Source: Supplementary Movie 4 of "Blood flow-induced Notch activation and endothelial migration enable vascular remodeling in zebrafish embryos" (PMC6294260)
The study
The authors film trunk intersegmental vessels (ISVs) in living zebrafish embryos. ISVs all start as arterial; some later become connected to the posterior cardinal vein and turn into veins. The authors ask how blood flow and Notch signalling affect vessel fate and the endothelial cells (ECs) lining the vessels.

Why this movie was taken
It follows ECs in an ISV that is arterial, for comparison with venous ISVs. Embryos are Tg(dll4:Gal4FF; UAS:lifeactGFP; fli1a:lifeactCherry): lifeactCherry (magenta) labels all ECs, lifeactGFP (green) arterial ECs; lifeact marks actin. No treatment is stated. Lateral view, anterior left. Left: colour merge. Middle: the same field in inverted grey (dark = bright signal; channel not stated, probably GFP). Right: a fixed drawing, labelled 'ventral', whose dotted box shows the region filmed: the lower ISV and two large trunk vessels, apparently dorsal aorta (red) and posterior cardinal vein (blue). A red arrow, when present, marks an arterial EC. The clock is in hours post fertilisation (hpf) but partly hidden; frame interval and scale are not given.

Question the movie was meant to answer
How do arterial ECs in the ventral part of an arterial ISV behave over time, in position and shape?

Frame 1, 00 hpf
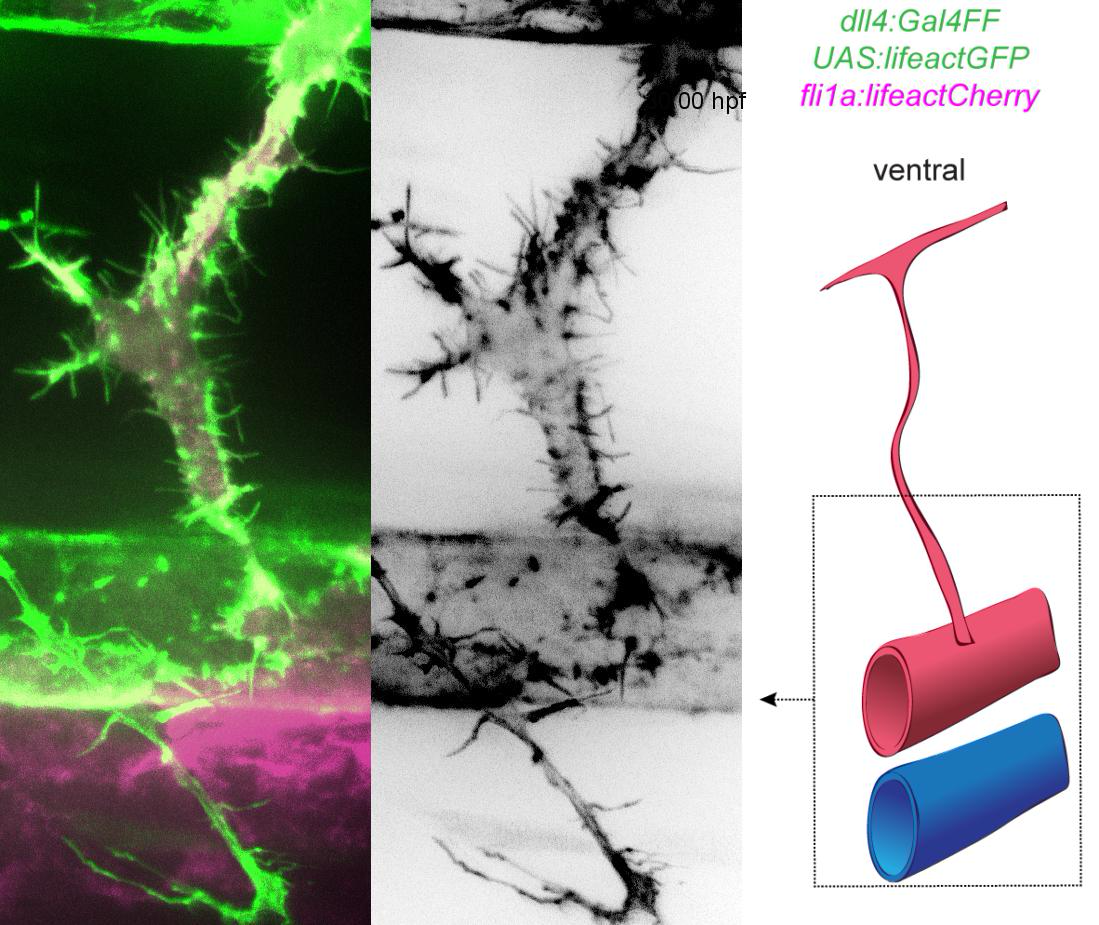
An intersegmental vessel (ISV) is a thin tube of endothelial cells that sprouts from the dorsal aorta and, while arterial, carries blood dorsally from it. In other work, a secondary sprout from the cardinal vein can connect to an ISV and make it venous, Notch signalling supports arterial identity, and endothelial cells can polarise and migrate against flow. This movie asks whether arterial cells at the base of an ISV that stays arterial hold their place, shift or change shape.

At the start, the ISV's endothelium is arterial down to the aorta: the dll4-driven reporter marks it along its length and also the aortic wall, while the vein below shows mainly the pan-endothelial lifeactCherry. The cells are far from quiescent. Actin-rich filopodia bristle from both sides of the vessel, and two larger branched protrusions reach anteriorly from its widened middle, so the endothelium is still exploring its surroundings. Toward the aorta the vessel tapers to a narrow, actin-rich connection; whether it is open to flow cannot be judged here. The slender GFP-positive process crossing the aorta and vein shows little Cherry and may be non-endothelial, perhaps neuronal. A single frame cannot reveal migration, and no cell is marked by an arrow yet.

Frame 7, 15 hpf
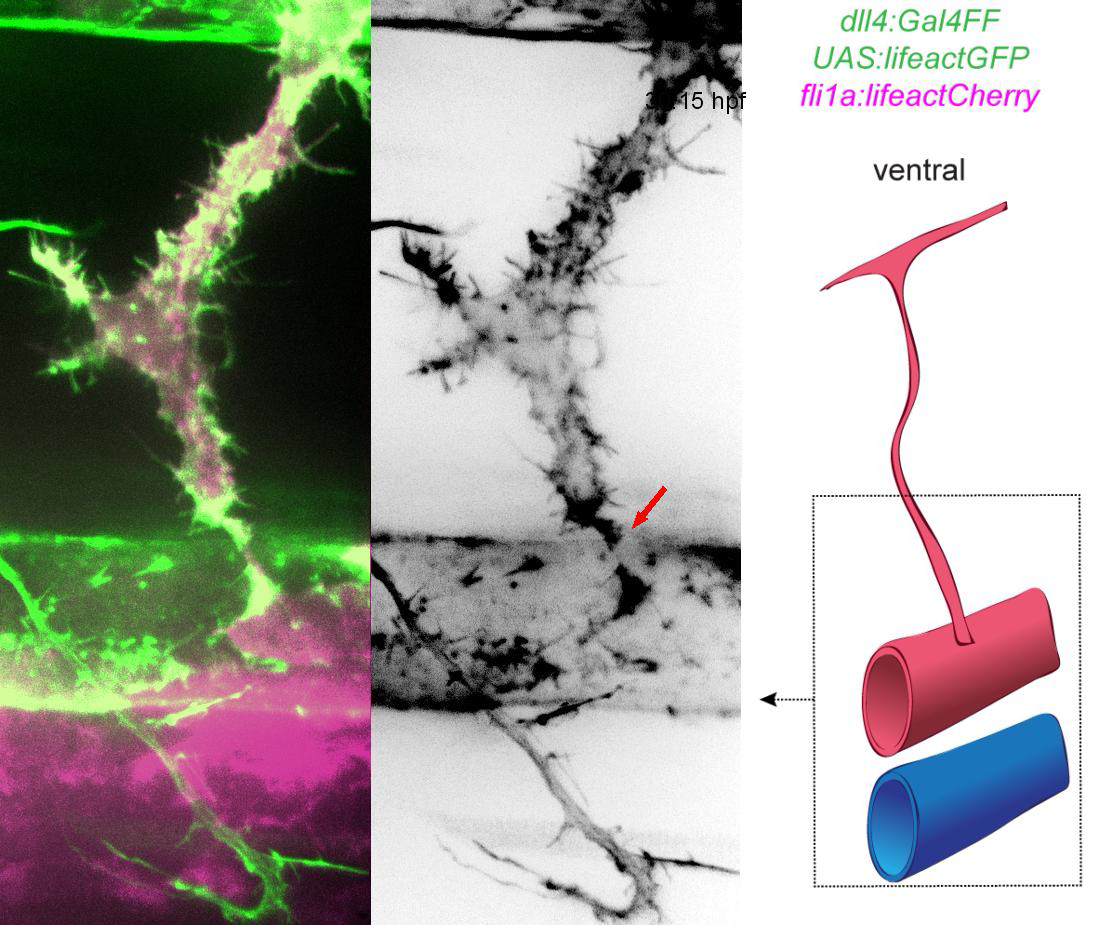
The arterial cell at the ISV base holds its position over this interval while its aortic foot narrows. The cell now marked by the arrow still bridges the tapered ISV and the dorsal aorta, with no net dorsal or ventral shift. Its foot loses roughly a third of its width and its ventral filopodia, leaving a smoother, concave edge, and the bridge above thins as well. The cell is probably drawing material in or being stretched along its length. The foot sits against an aortic patch rich in Cherry but poor in GFP, so the aortic wall is less uniformly GFP-positive than I implied, perhaps through mosaic Gal4 expression or lower dll4 activity.

Higher up, many filopodia shorten and the anterior protrusions become more compact, without the vessel body moving. This suggests local retraction of exploratory protrusions rather than migration. The visible clock digits probably follow a hidden "3", so this likely spans minutes at 30-odd hpf, too short to exclude slow migration. The Cherry increase in this last frame appears everywhere at once, so it reflects imaging rather than loss of arterial identity.

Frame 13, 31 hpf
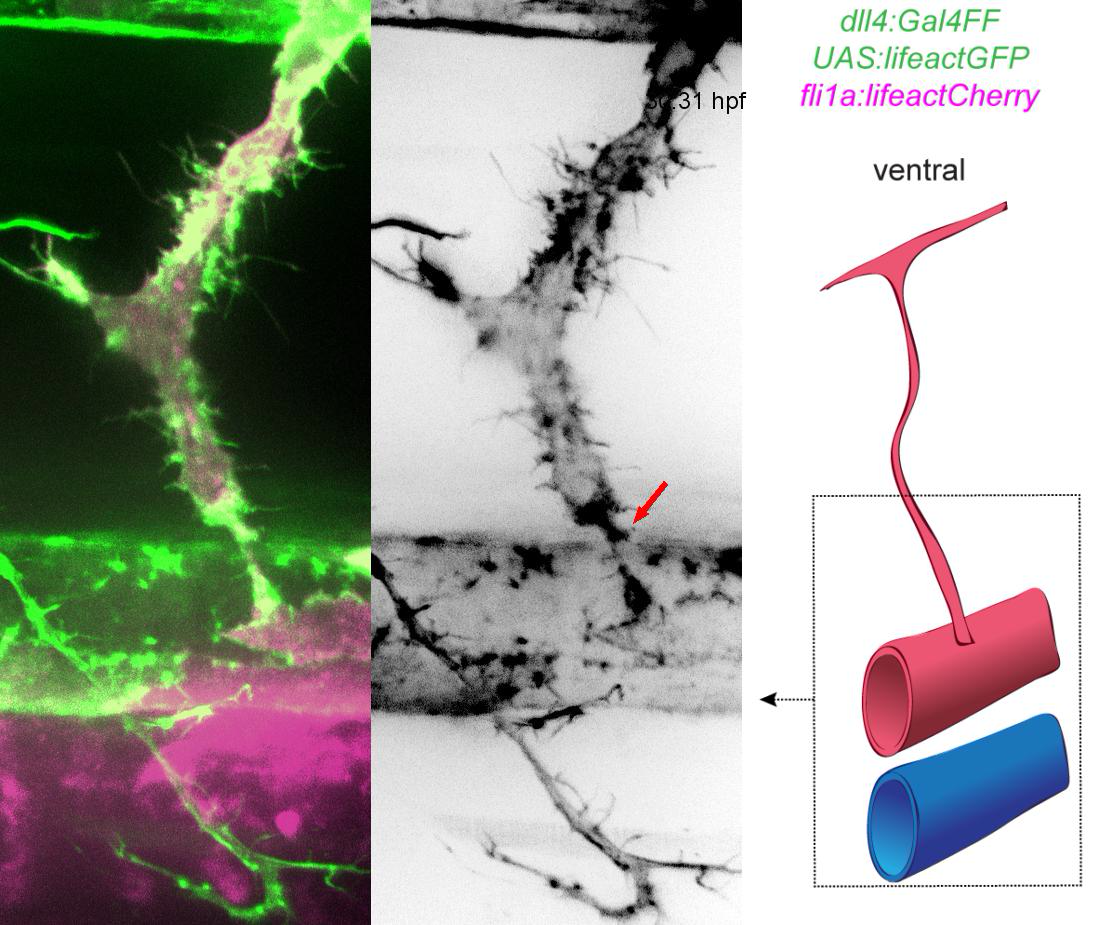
The arterial endothelium is pruning one exploratory protrusion while keeping another, and the marked cell at the base stays anchored. The lower anterior protrusion loses its branches and shrinks stepwise to an actin-rich stub, whereas the upper one persists, its tip thinning into fine filopodia beside the nearby GFP-positive process. Probably the lower arm lacked stable adhesion or guidance support, so actin disassembly and retrograde flow outpaced assembly; whether the upper arm has made a contact cannot be judged.

On the posterior side, a looped filopodium disappears while new long, straight ones extend from just above it, so the vessel is redistributing its protrusions rather than becoming quiescent.

The arterial cell still links ISV and aorta without clear net movement. Its bridge looks slightly thinner and its aortic foot narrower, perhaps through tension or actin redistribution, though the change is small. Fine processes again project from the foot's ventral side, so the smoother edge I noted earlier was transient.

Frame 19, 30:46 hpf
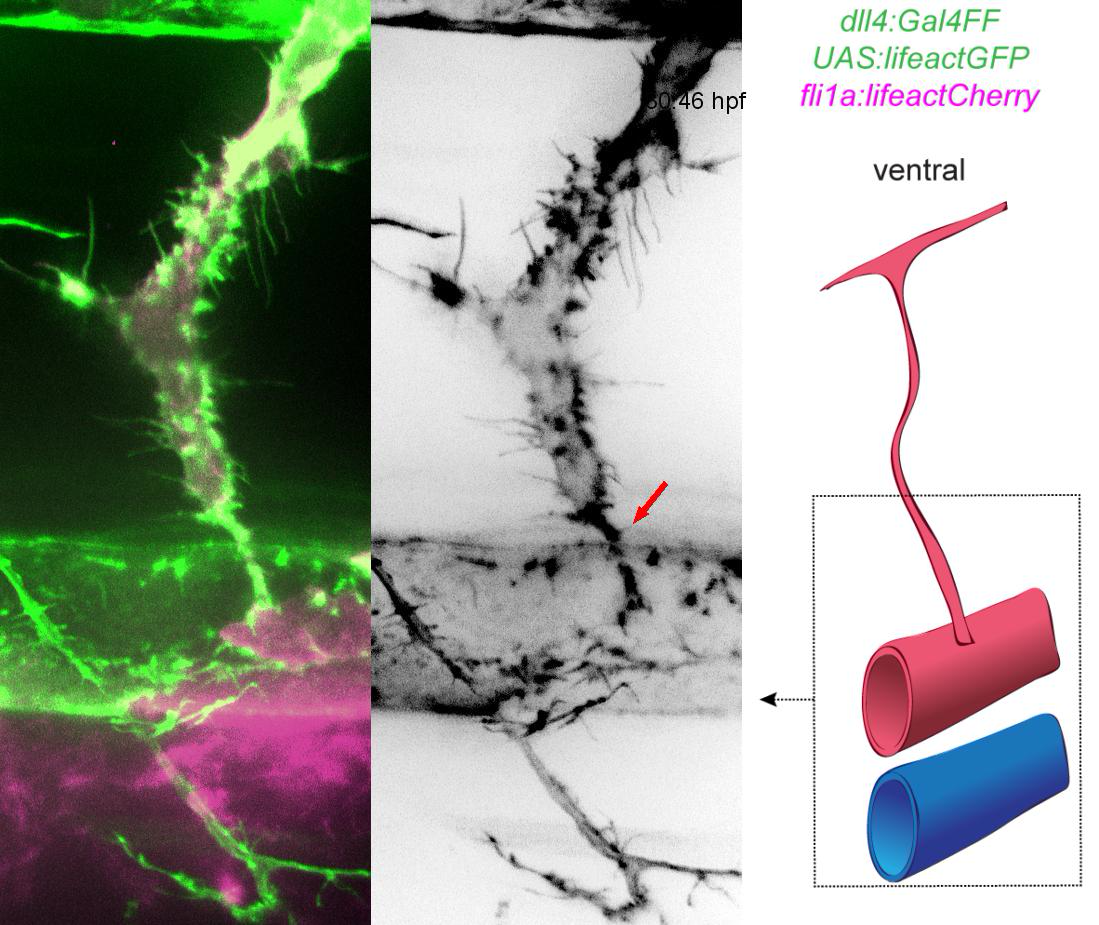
The marked arterial cell is being remodelled into a slender tether without leaving the aorta. Its broad triangular foot narrows progressively to about the width of the bridge above, which itself thins no further, so foot and bridge now form one strand of nearly even width. Its ventral end stays beside the Cherry-rich aortic patch. Tension along the ISV or redistribution of cell material could produce this; dorsal migration is possible, but the cell shows no clear net displacement yet. The clock now reads 30:46, placing this interval at about 15 minutes and clarifying the earlier readings as minutes after 30 hpf.

Higher up, the endothelium withdraws its anterior bulge, absorbing the stub left by the lower arm. The upper arm becomes a compact actin-rich knot on a thin neck, so the arm I described as persisting is now retracting at its base, although its tip still sends out a new filopodium. Late in the interval, long filopodia emerge from the upper posterior side and lower anterior side, showing renewed local exploration alongside retraction.

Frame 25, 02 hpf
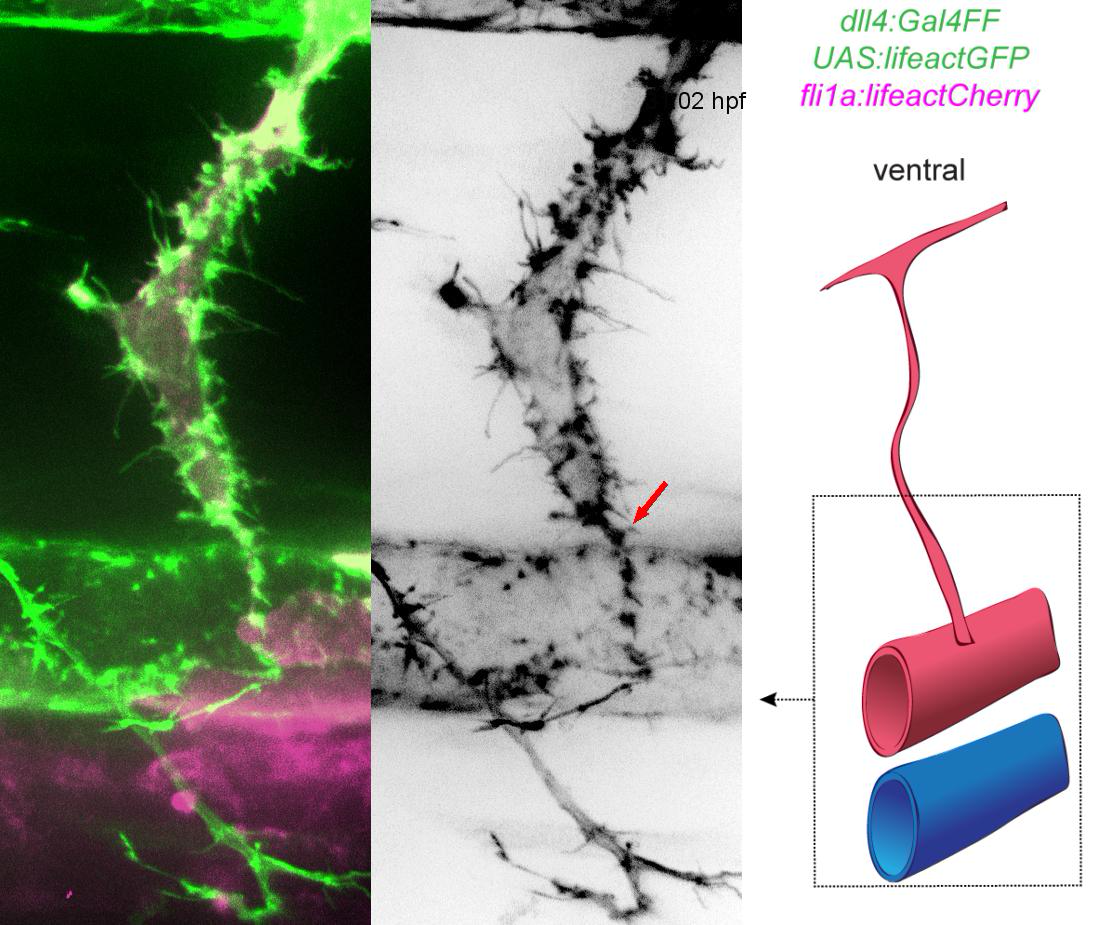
The marked arterial cell briefly sends a process ventrally over the aorta while the strand behind it keeps thinning. A GFP-positive spike first descends from its foot across the face of the Cherry-rich patch, meeting actin that already lined the patch's lower edge. The two then form a beaded chain reaching about three-quarters of the way from aortic roof to floor. The patch's tip meanwhile withdraws posteriorly into a rounded knob that the chain encircles. Because the lower part joins pre-existing edge actin, only the spike is clearly an extension of the marked cell; the rest may belong to a neighbouring aortic cell.

The upper end stays at the ISV base, so the cell is stretching rather than moving dorsally as I had suggested was possible. Ventral extension would point upstream under arterial flow, but no flow or open lumen is resolved, and in other work most ISVs are not perfused before a venous sprout connects (PMC6737902).

Higher up, the anterior knot's filopodium stays against the tip of the GFP-positive neighbouring process for over ten minutes, then shortens as that process fades or leaves focus; true contact cannot be judged. New filopodia, one long and curved, sprout near where the lower arm was absorbed, so that edge remains competent to explore. The clock now implies 31:02.

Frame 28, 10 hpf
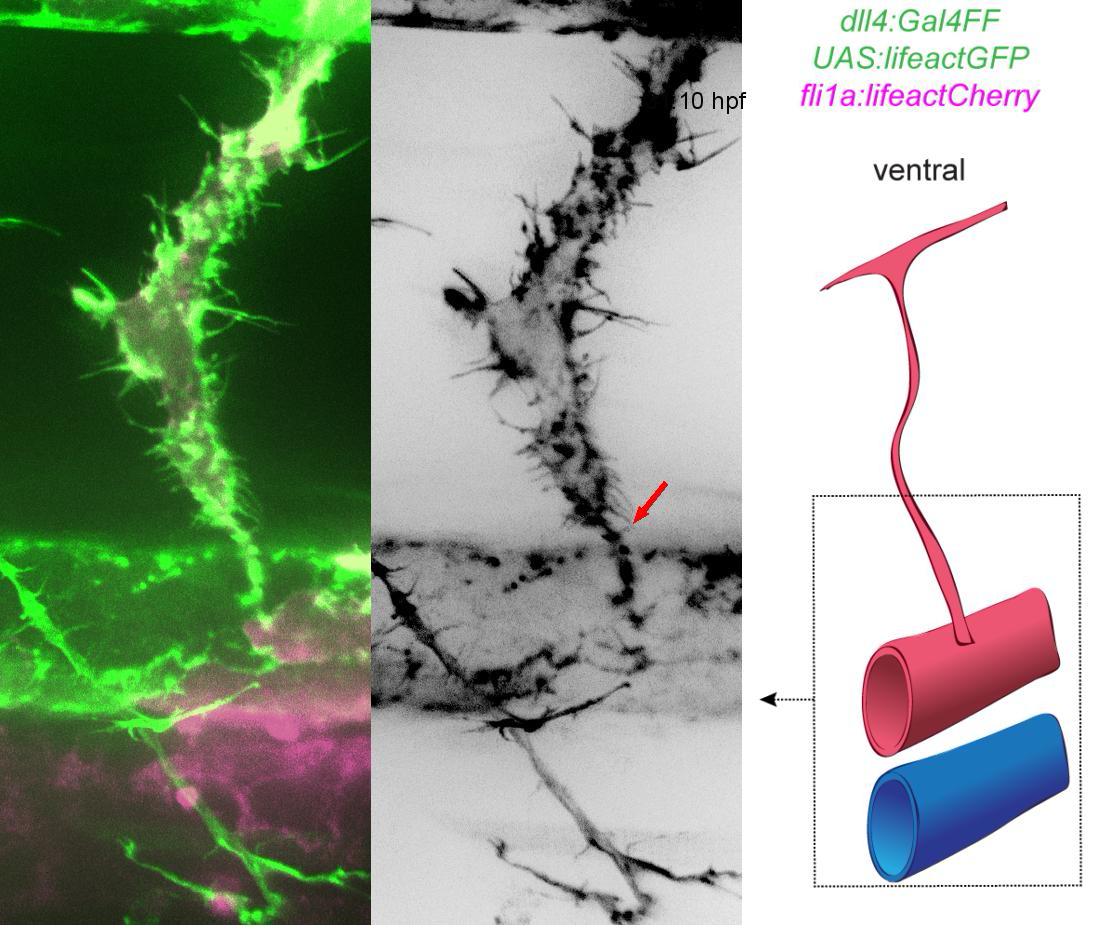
The marked arterial cell is gathering actin back into its bridge instead of extending further ventrally. Over about eight minutes, the beaded strand below the ISV base thins, then thickens into a short rod with a small hooked end on the aorta. The link onward to the Cherry-rich patch becomes faint and interrupted, while the lowest actin of the chain stays behind as a spot on the patch's lower edge. The foot and this spot therefore separate, which suggests that the lower part belonged to an aortic cell margin, or that the marked cell's extension was unstable. Contraction or actin flow toward the ISV could explain the thickened rod. Actin labelling cannot show whether a thin membrane still spans the gap.

Just above, a GFP-poor pocket fills with actin spots as the ISV base narrows into a cone fringed with short filopodia. This could be cell material moving in or a small lumen-like space closing; no flow is resolved.

Higher up, the anterior knot grows a second finger, the long curved filopodium gives way to straighter ones, and posterior filopodia gain a broader actin-rich base, so exploration continues while the body stays put. The patch's tip keeps withdrawing posteriorly beside the stationary foot.

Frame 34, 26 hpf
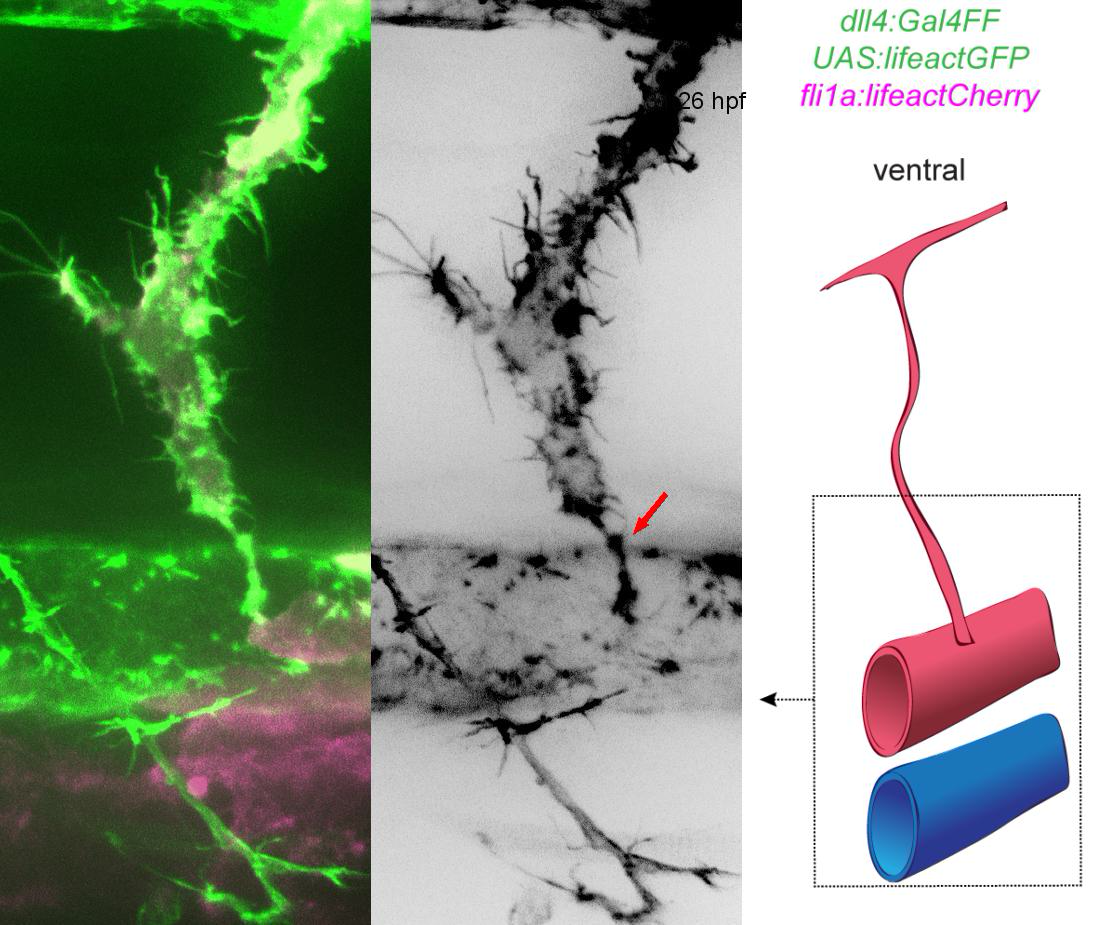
The marked arterial cell keeps its hold on the aorta, and its bridge becomes a continuous actin-rich stalk. Over about 16 minutes, GFP-positive processes briefly reach around the tip of the Cherry-rich patch, then largely fade, leaving a compact foot about halfway from aortic roof to floor, the same level as half an hour or more earlier. Gathering actin therefore does not raise this end dorsally. The cell is probably reinforcing a cable under tension while testing and abandoning ventral extensions. The separate actin spot on the patch's lower edge persists and slides posteriorly, away from the foot, so it behaves independently of the marked cell and probably marks an aortic cell margin.

Just above, posterior filopodia shorten and the GFP-poor interior reappears inside an actin-rich outline, so the earlier filling was reversible. This could be a small lumen changing shape or simply shifting cortical actin.

Higher up, the anterior knot regrows into an arm, fanning long filopodia anteriorly and one ventrally, while the adjoining bulge narrows. Cell material probably flows into the arm. Long posterior filopodia shorten to an actin-rich patch, so exploration shifts anteriorly.

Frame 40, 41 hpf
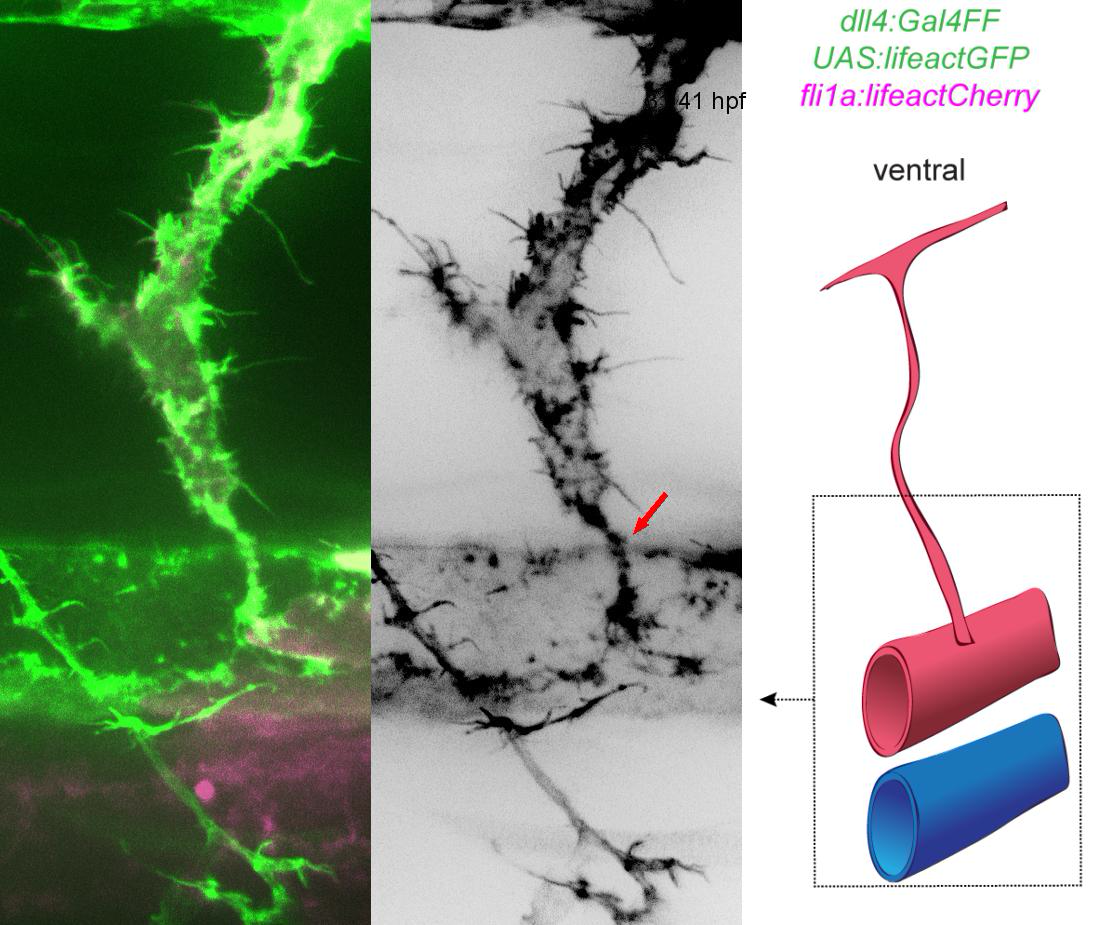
The marked arterial cell is spreading its foot again on the aorta while its upper end stays at the ISV base. Over about 15 minutes, the compact foot fills into an actin-rich wedge, then sends short processes along the edge of the Cherry-rich patch. The stalk above loses its even actin and turns beaded where it crosses the aortic roof. The continuous cable I described was therefore a passing state. Actin is probably being redistributed toward the foot, renewing its grip under tension, with no net dorsal movement.

Nearby, actin along the ventral aortic wall builds up, then condenses into an irregular strand reaching toward the foot. This could be remodelling at aortic cell edges; a junction with the marked cell is not resolved.

Higher up, the anterior arm withdraws its long ventral filopodium and thins its fan, while long filopodia grow posteriorly from several levels. The anterior bias I noted was thus temporary, as the vessel body stays put.

